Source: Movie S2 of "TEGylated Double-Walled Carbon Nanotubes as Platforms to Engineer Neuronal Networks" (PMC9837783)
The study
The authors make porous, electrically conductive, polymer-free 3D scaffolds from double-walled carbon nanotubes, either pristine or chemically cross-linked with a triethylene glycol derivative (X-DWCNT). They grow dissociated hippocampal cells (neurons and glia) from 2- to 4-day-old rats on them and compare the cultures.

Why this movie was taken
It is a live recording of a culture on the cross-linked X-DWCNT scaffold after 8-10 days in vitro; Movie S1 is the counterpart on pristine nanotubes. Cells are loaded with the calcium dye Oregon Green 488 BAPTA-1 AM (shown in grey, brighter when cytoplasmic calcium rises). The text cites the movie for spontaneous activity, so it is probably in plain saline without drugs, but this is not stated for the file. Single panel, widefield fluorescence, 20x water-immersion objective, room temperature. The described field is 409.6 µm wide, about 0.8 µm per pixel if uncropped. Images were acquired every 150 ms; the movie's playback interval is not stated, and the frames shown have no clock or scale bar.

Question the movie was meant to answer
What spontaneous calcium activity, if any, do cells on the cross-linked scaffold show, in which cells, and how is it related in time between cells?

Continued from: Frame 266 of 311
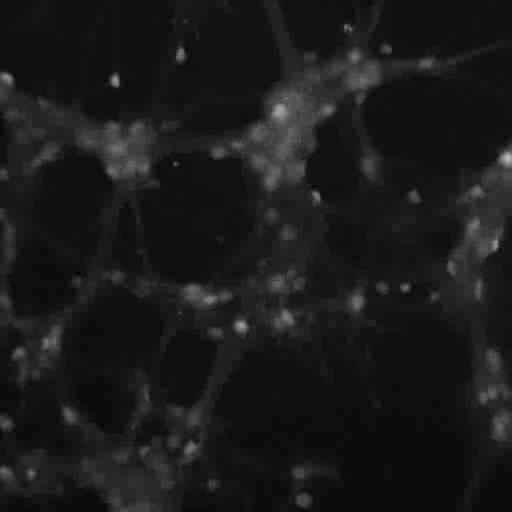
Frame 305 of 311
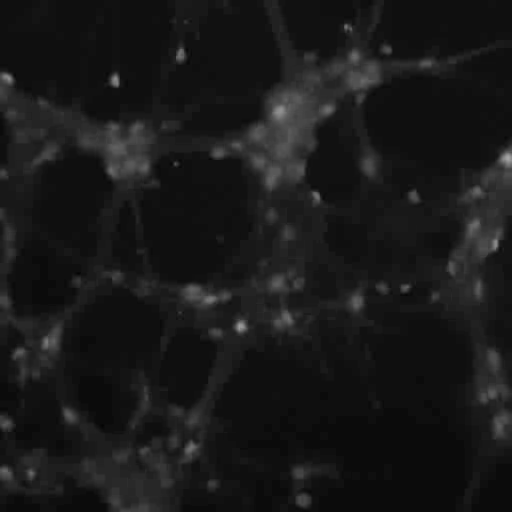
The round soma beside the branched cell in the central chain gives the largest rise in this cell so far: it jumps by about 40% between frames 294 and 295, stays high to about 301 and is back at its earlier level by 305. If every acquired frame was kept, calcium rose within about 150 ms, stayed up for roughly a second and then cleared within about 0.6 s. A one-frame onset with a held plateau fits a neuron firing a sustained train, with calcium entering through voltage-gated channels and then being pumped out; a fast store release in a glial cell is less likely.

This cell had shown only small rises before, so its brightness is not only heavy dye loading. The branched cell beside it is raised by about 6% at 289-297 and then falls, which overlaps but begins earlier and so is not a simple follower. A soma in the end cluster rises by nearly a fifth at 286-292, before the event.

The touching somata do not follow, the knots only lose a little glow and the packed strand stays quiet, so the firing did not visibly recruit other cells. Activity remains cell by cell, without a network burst.

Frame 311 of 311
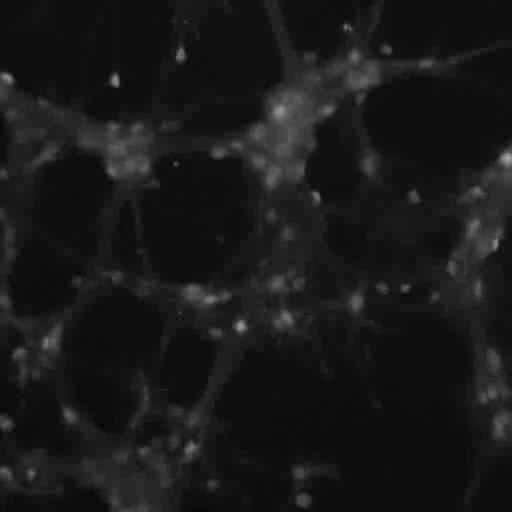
The network ends the recording at rest: over these last six frames, about 0.9 s if every acquired frame was kept, no knot brightens as a whole, the packed strand shows no new transient and no group of cells rises together. The round soma beside the branched cell stays at its resting level, so its event is complete: a fast rise, a plateau of about a second and full recovery, as secure as those in the packed strand.

Over roughly 47 s on the same assumption, the scaffold supports dye-retaining cells with frequent but local calcium activity, best explained by neuronal firing in scattered cells, with some slower rises that could be glial. Neurite cables join the knots, and cells in the strand and in the end cluster sometimes rise within a second of one another, yet nothing here shows synapses recruiting the knots together. Weak coupling, low excitability at room temperature or bursts rarer than this recording could each explain that, and spikes too small to see remain possible.

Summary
Hippocampal neurons and glia on the cross-linked nanotube scaffold form knots of somata joined by neurite cables across cell-free gaps, and that layout holds throughout. Spiking opens voltage-gated calcium channels and brightens the dye; pumps and exchangers then clear the calcium.

Times assume every 150 ms frame was kept, about 47 s in all. Single cells are active almost from the start: a soma in the end cluster at about 3 s (frame 20), then the chain soma nearest the packed strand at about 6 s (frame 42). A strand neuron fires at frames 52, 61, 95, 111 and 126, and again around 168 and 210. The densest episode is frames 61-70, when somata in the strand, the chain and the end cluster rise within about 1.3 s. The smaller touching soma fires four times between frames 110 and 148. Four end-cluster somata are raised together around frames 192-206. The largest late event is the round chain soma at frame 295, up by about 40% and recovered by 305. Brief tissue-wide brightenings, strongest at 59-60 and 265, reverse within a frame or two and are probably illumination flicker. No network burst is seen.

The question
Cells are spontaneously active, if no drug was present. About a quarter of soma-like spots (33 of 129) show at least one rise above 12% before frame 236. Most rise within a few frames and lose half of the rise in under a second, which favours neuronal spiking; plateaus of one to two seconds could be sustained firing or astrocyte store release. No marker identifies the cells. In comparable hippocampal cultures with this dye, such episodes were blocked by tetrodotoxin [PMC5407555].

In time, activity is mostly asynchronous. Onsets within 0.75 s of one another are no more frequent than expected by chance, though a weak excess at slightly longer windows leaves room for loose, local recruitment, as in the strand and the end cluster. Cultures on multiwalled nanotubes have shown nearly all cells active and strongly correlated [PMC5407555]; this field does not look like that. Absence of synapses does not follow: small or gradual signals are lost to compression, buried cells are hidden, and rarer bursts could be missed. The pristine-nanotube recording also shows single-cell transients, and one field of each cannot rank the scaffolds.

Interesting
1. The strand neuron fires in irregular repeats, from 1.35 s to about 6 s apart, and the smaller touching soma every 2-3 s for a while. This could be intrinsic excitability or fluctuating synaptic input; I am fairly sure that each is one cell. Patch recording with glutamate and GABA receptor blockers would separate the two, and tetrodotoxin would test for spikes.

2. The end cluster may be a small functional unit: four neighbours share a rise of about 2 s and some repeat it around frames 250-260. Local synapses or astrocyte coupling could explain it; I am unsure which. A glial marker, gap-junction block and uncompressed imaging would tell.

3. Signal falls by about 40% overall by frame 311. The brightest soma in the large upper knot loses about as much as typical cells, but the round chain soma loses only about 10%. Bleaching is the likeliest general cause; a gradual rise in resting calcium or fresh dye conversion might offset it in the round cell. I am sure of the dimming, not of its cause. Ratiometric imaging and intermittent illumination would help.

